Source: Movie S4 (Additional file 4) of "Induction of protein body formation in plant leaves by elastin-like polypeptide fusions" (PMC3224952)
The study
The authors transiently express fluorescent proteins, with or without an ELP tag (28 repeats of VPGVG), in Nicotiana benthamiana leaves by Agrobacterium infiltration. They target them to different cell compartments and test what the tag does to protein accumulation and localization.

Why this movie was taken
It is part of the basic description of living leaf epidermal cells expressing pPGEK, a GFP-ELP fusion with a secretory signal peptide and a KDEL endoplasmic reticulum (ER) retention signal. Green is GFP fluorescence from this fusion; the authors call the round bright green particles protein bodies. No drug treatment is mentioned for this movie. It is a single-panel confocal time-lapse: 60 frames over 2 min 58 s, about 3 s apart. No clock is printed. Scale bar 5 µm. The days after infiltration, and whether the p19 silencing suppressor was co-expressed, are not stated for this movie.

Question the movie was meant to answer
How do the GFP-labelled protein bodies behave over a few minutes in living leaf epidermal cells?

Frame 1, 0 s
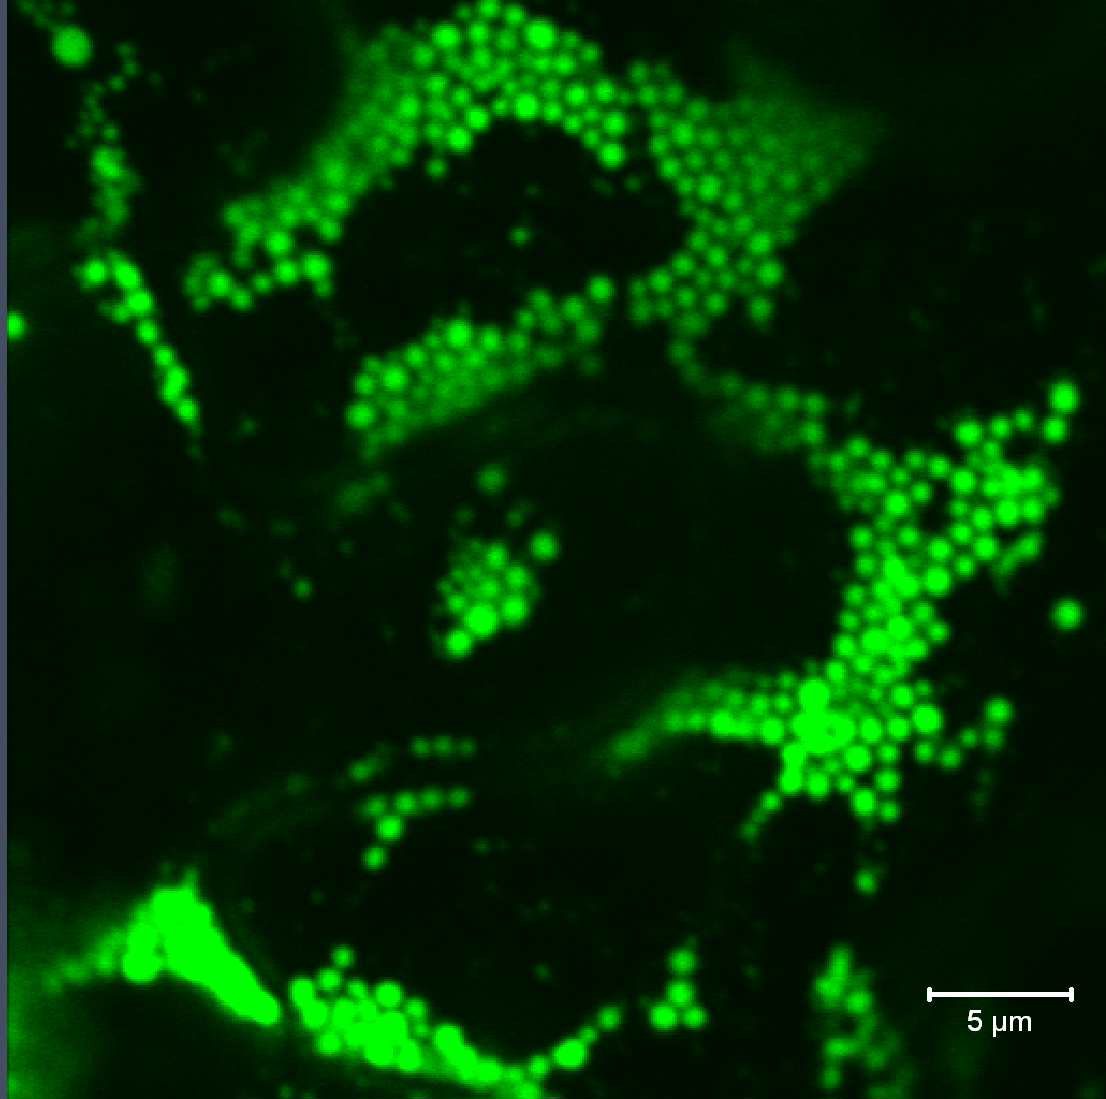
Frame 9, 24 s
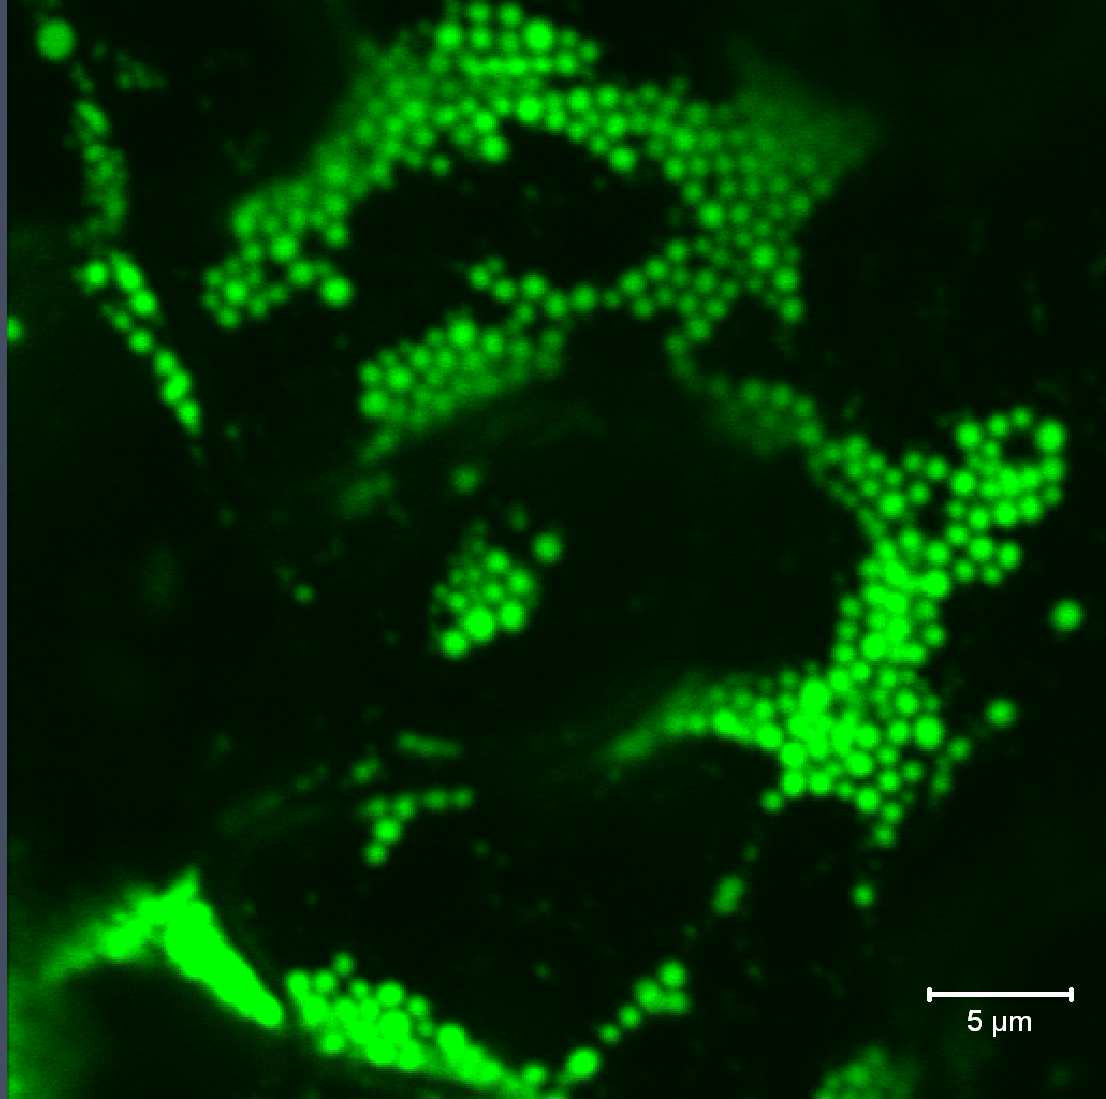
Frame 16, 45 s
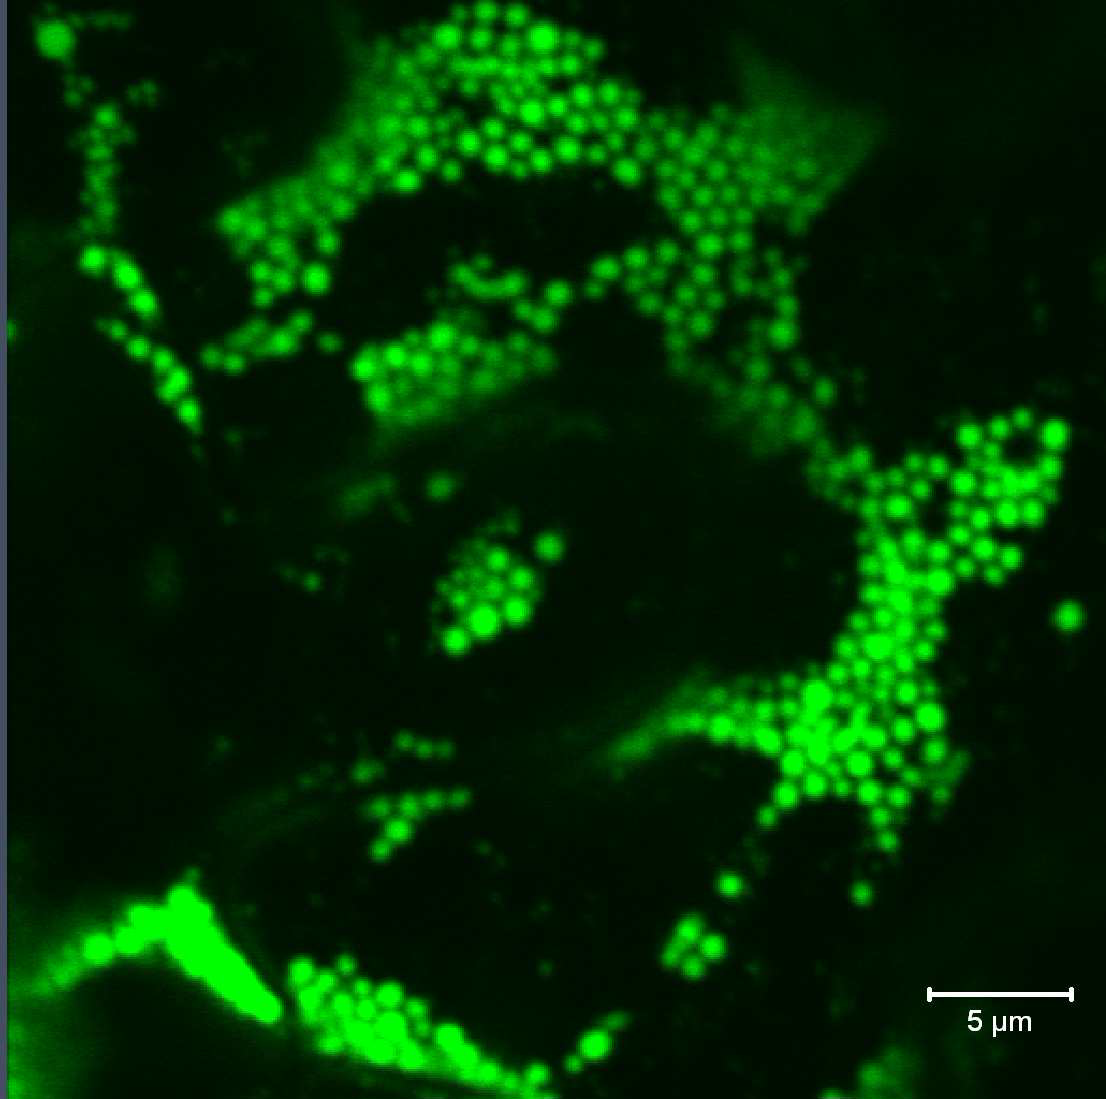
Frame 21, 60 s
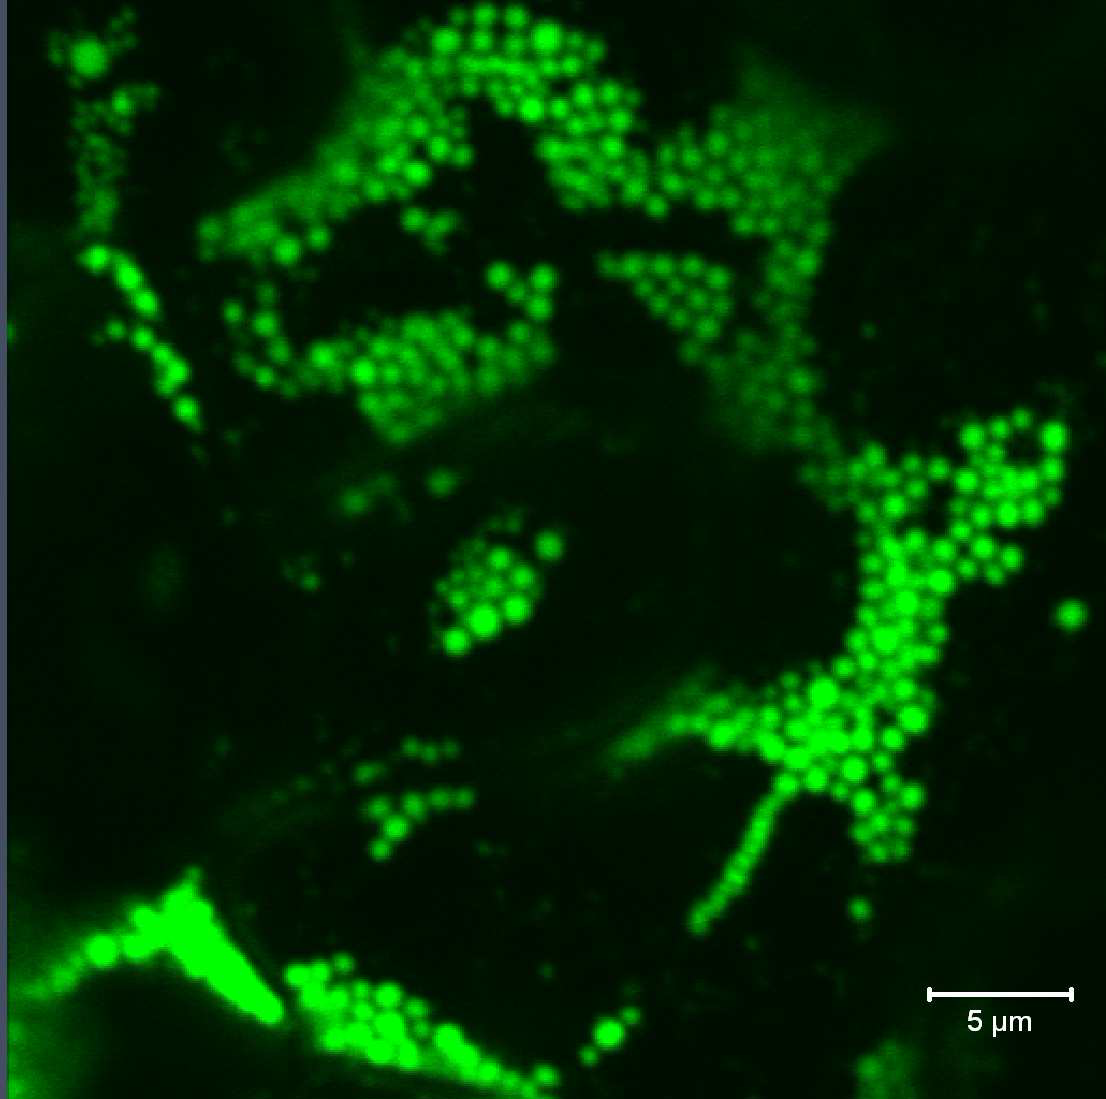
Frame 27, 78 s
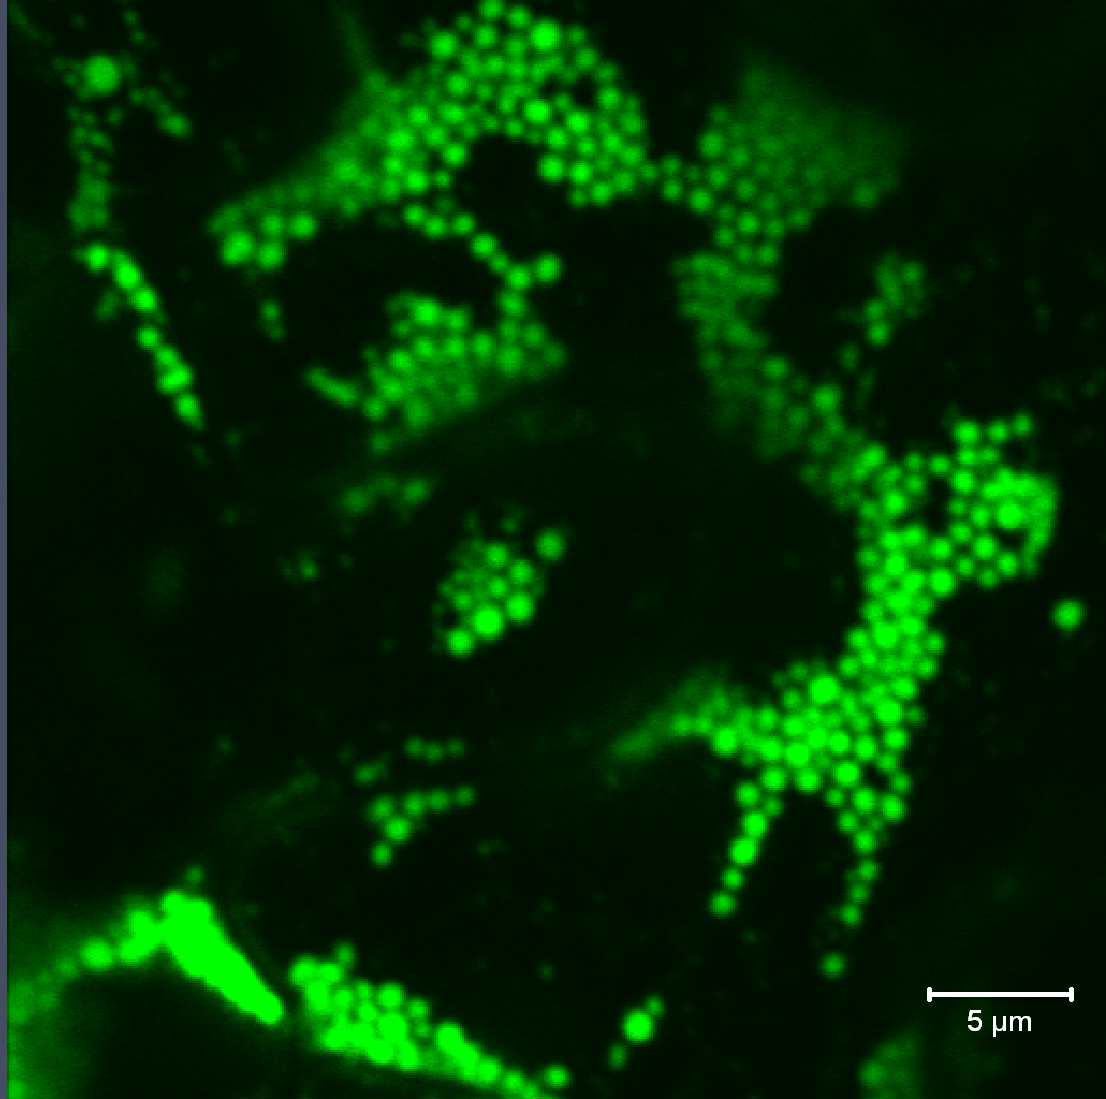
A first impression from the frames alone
A single body creeps steadily toward a dim patch and ends as one compact two-lobed blob: a slow mode and a possible slow coalescence. Seen: at 0 s a dim round body sits well separated from a dim patch, toward the arc from the island. It shifts the same way in almost every close-up, roughly 2.5-3 µm by about 80-90 s (about 0.03 µm/s by eye). It then sits beside the patch as an arch-like pair (100-133 s) and from about 136 s to the end appears as a compact blob. The big island bodies next to it do not shift, so this is not field drift. Inference: this is about ten times slower than the bursts and is persistent in one direction, so it may be slow ER or cortex remodelling or weak capture by a strand. The end state is the movie's best candidate for joining of two GFP structures, which the notes missed when reporting no clear fusion. Both objects are dim and probably slightly out of focus, so overlap is equally possible.

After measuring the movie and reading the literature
A slow droplet meets its neighbour without full fusion
One protein-filled droplet in a leaf cell creeps about 3 micrometres to a faint neighbour, but two separate peaks remain to the end of the movie, and dozens of other droplets in the same movie drift at similar slow speeds.

In living leaf epidermal cells, GFP-ELP collects in round protein bodies. The first reader picked out one dim body that seemed to creep to a dim patch and possibly fuse with it. There is no z-stack, no ER or actin marker and nothing after 178 s, so the carrier, true contact and later fate are untested.

The movement is real, in one body. Against two island bodies that shifted at most 0.3 µm, it travelled about 3 µm. It is not one uniform creep. For 48 s it moves almost straight at 0.038 µm/s, further than any of 5,000 random-direction simulations; it then pauses, hops about 0.75 µm in 6 s, and afterwards moves no more than random steps would give.

Complete fusion did not happen. The last frames keep two peaks 0.95 µm apart, with a valley at 0.80 of the lower peak. Adding the early body to itself gives 0.76, and adding it to the patch as it was before arrival gives 0.85 or 0.95, depending on the frames used. Neighbouring pairs in packed clusters have medians of 0.65 to 0.79. Two unfused bodies side by side, or one above the other, are therefore enough. Some measurements are less kind to this reading. At frames 46-52 the valley of 0.72 lies between two unfused models (0.55 and 0.80). In a synthetic control, full fusion leaves one peak, but a half-fused neck still shows two, and two clean spheres dip further (0.52) than is seen here. A partial neck is thus unlikely, not excluded. Summed light cannot decide, because focus and bleaching both changed.

The slow drift is not special to this body. With one criterion, straight drift above 0.02 µm/s for 48 s, 56 of 394 tracks in this movie qualify, and the tracker ranks this body seventh in speed. In untreated S6, 208 of 1105 qualify; after latrunculin B none of 734, and with a myosin tail none of 260. With one movie per inhibitor, in different cells and at different scales, this is consistent with slow actomyosin-dependent transport rather than proof of it for this body.

The source paper already reports stop-and-go movement, a variety of patterns and apparent trafficking along the cortical ER, stopped by both inhibitors. Its figures on these bodies show growth, clustering, alignment with actin, BiP content and separate membranes. Later work proposes that body mobility is movement of the ER itself, which would fit; here that is inference. What is left as new is only speeds and counts. A slow, ER-linked merger left unfinished keeps about 5%.

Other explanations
(1) Complete fusion (under 2%). For: looks like one blob at normal display. Against: two peaks in frames 56-60; synthetic full fusion gives one peak. (2) Partial fusion or a neck (about 7%). For: valley 0.72 at frames 46-52 exceeds one unfused model (0.55), and a synthetic neck also keeps two peaks. Against: final valley 0.80 is no shallower than either patch-plus-body unfused model (0.85, 0.95); a pre-existing bar in the patch can fill the gap. (3) Overlap at different heights without contact (about 30%, a sub-case of the best reading). For: blurred patch, lobe brightens 66 to 110. Against: nothing decisive. (4) A tightening ER or membrane link (about 10%). For: a faint tail from the patch toward the body in frames 1-25, and the late shift of the patch. Against: the tail could be out-of-focus bodies; no marker. (5) Field drift (under 2%). Against: island moved at most 0.3 µm, the other way. (6) Diffusion (under 2% for the first 48 s; adequate for frames 25-60).

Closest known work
Nearest: PMC3224952 (source, opened in passages): same construct, stop-and-go actomyosin-dependent movement; differs only in giving no slow-drift numbers and no account of this event. PMC4876836 (opened in passages): ELP bodies stay in the ER and exchange contents, and their mobility is proposed to be ER movement; no fusion in the passages read. PMC5425386 (opened in passages): review, bodies move along the ER network and grow with accumulation. PMC4033215 (opened in passages): myosin XI and ER remodelling, no protein bodies. PMC13680970 (opened in passages): runs and pauses of other organelles in the same leaf cells. PMC3659085 (opened by keyword): mobile ELP bodies in stable tobacco. Left as new: only the speeds and counts, which refine a known behaviour.

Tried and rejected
Field drift. Random walk as the cause of the first 48 s. Intensity conservation as a fusion test, because focus and bleaching change the sum. A unique slow mode, because the same tracker finds 56 such tracks in S4; two regions with faster-ranked tracks were viewed and bodies there shift slowly within thinning clusters and chains. The first S7 run used a guessed 3.6 s per frame and gave 1 of 770; rerun at the legend's 157 s for 50 frames it gives 0 of 734, maximum 0.016 µm/s. My earlier statement that the dip shows no fusion was narrowed to no complete fusion after the synthetic control. The reader's 'ten times slower than the bursts' was not measured.

